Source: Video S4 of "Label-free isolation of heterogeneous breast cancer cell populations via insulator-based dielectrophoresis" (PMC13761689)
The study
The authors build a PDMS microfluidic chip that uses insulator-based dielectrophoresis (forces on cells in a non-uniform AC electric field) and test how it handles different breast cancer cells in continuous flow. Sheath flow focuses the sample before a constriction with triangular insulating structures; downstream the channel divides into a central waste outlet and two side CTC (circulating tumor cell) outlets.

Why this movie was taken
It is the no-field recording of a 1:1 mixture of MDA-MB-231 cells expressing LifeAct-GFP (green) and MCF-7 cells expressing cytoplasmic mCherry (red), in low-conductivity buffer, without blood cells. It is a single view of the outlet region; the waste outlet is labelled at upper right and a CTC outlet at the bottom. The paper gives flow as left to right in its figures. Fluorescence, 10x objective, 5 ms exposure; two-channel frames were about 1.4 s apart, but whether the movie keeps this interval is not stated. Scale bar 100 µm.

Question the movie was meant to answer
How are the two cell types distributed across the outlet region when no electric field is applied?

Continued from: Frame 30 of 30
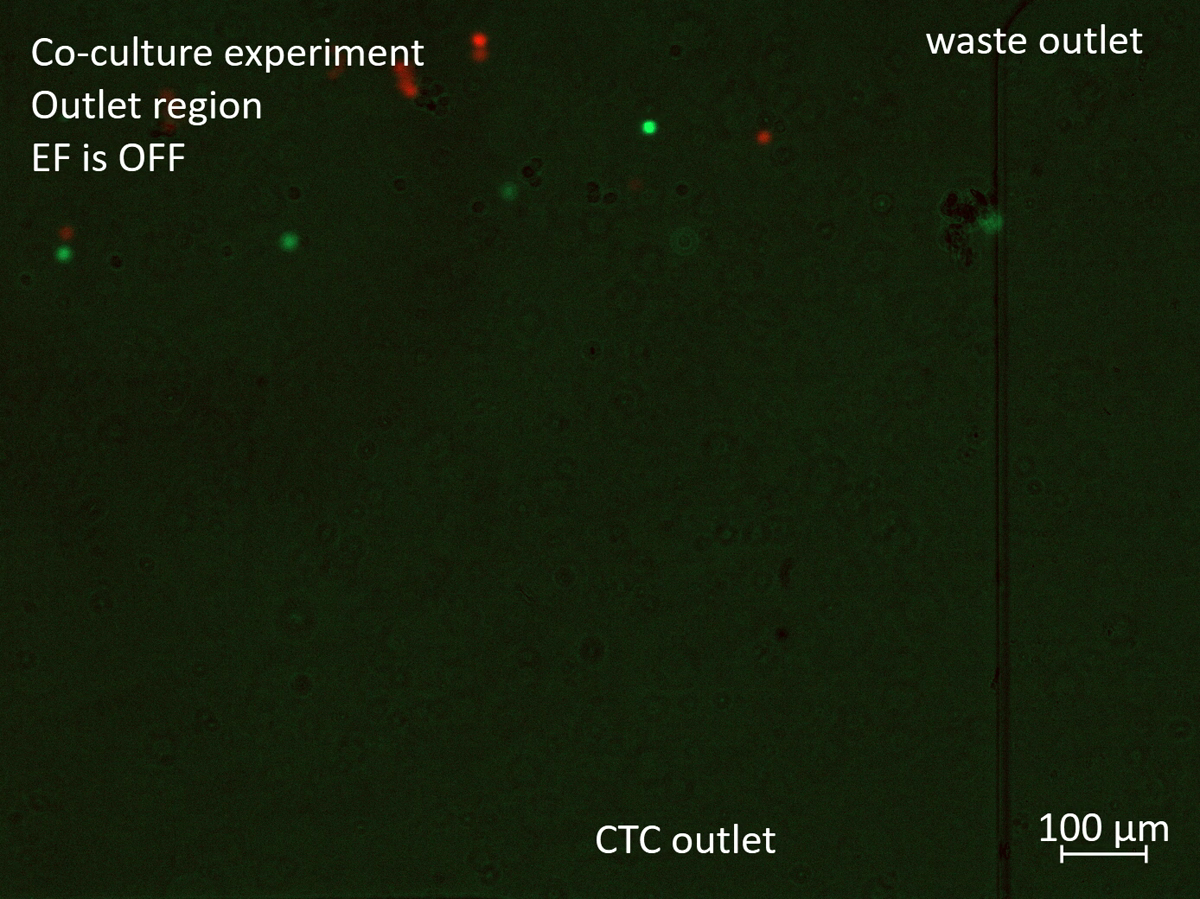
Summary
Detached MDA-MB-231 (LifeAct-GFP) and MCF-7 (mCherry) cells cannot crawl in suspension, so laminar flow carries them. Sheath flow probably sets each cell's lateral position, and with the field off no dielectrophoretic force should shift it. Times are given as frames; the movie lasts roughly 40 s if the 1.4 s interval was kept. Transmitted light shows only with the GFP exposure, and no mCherry cell has a dark body at its position, so the two reporters are recorded at different moments.

From frame 1 to 30 both lines shared the band leading to the waste outlet, lying closer to its entrance downstream. Nearly every frame brought a new set of cells, so individual paths could not be followed. The mix swung between frames (MCF-7-rich at 11, MDA-MB-231-rich at 12) no more than chance arrival predicts, with a slow drift toward MCF-7. Singles, MCF-7 clusters and outsized bodies (17, 21, 23) all travelled in the band. Blurred cells strayed about 90-230 µm beyond it in roughly half of the frames, about a dozen sightings of each line. One MDA-MB-231 cell appeared on the CTC outlet side at frame 22 and was gone in the next frame. One GFP cell stayed trapped at the outlet wall throughout.

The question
Without the field, both lines are intermingled in one band on the waste side, and the CTC side is nearly free of fluorescent cells. The movie answers this clearly for the qualitative distribution (frames 1, 12, 18, 24 and 30). The lines take the same lateral position along most of the band; only close to the waste entrance do the GFP cells lie about 30 µm farther from it. Frame 22 shows that leakage can occur, and the strays show weaker escape from focusing. In the companion field-on recording of this outlet (Video S3), both lines and the dark bodies lie mostly at the CTC side, so the contrast is large. Upstream with the field off (Video S2), the cell stream runs about 200 µm off the constriction axis, so focusing is not perfectly central. The movie answers only partly for numbers: cells turn over between frames, the waste mouth is largely out of view, and only one CTC outlet is seen.

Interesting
1. MCF-7 signals are more often lobed, elongated or large than MDA-MB-231 signals (41 of 142 against 14 of 132 bright ones; frames 9, 21, 24). This fits functional E-cadherin in MCF-7 and its absence in MDA-MB-231 (PMC6875428), or incomplete dissociation. I am fairly confident of the difference, less of its cause. Counting cluster sizes before loading, with and without calcium chelation or E-cadherin-blocking antibody, would test it.

2. GFP and mCherry signals sometimes touch or overlap (frames 16, 18, 21, 30), but no more often than when frames are mismatched, as expected from exposures at different moments. The movie therefore gives no evidence for adhesion between the lines. GFP cells touching a dark body in the same exposure (9, 25) are better candidates, with low confidence. Simultaneous two-channel, high-speed imaging would decide.

3. Dark round bodies, single or grouped, travel in the band (frames 13, 19, 24) about as numerously as mCherry signals (218 and 246 detections). They are probably MCF-7 cells seen in the GFP exposure without their mCherry, and their shift to the CTC side with the field on supports their being cells. Confidence is fairly high that they are cells, moderate that most are MCF-7, since GFP-poor MDA-MB-231 would look the same. A nuclear dye with simultaneous imaging, plus flow cytometry of each line, would decide.

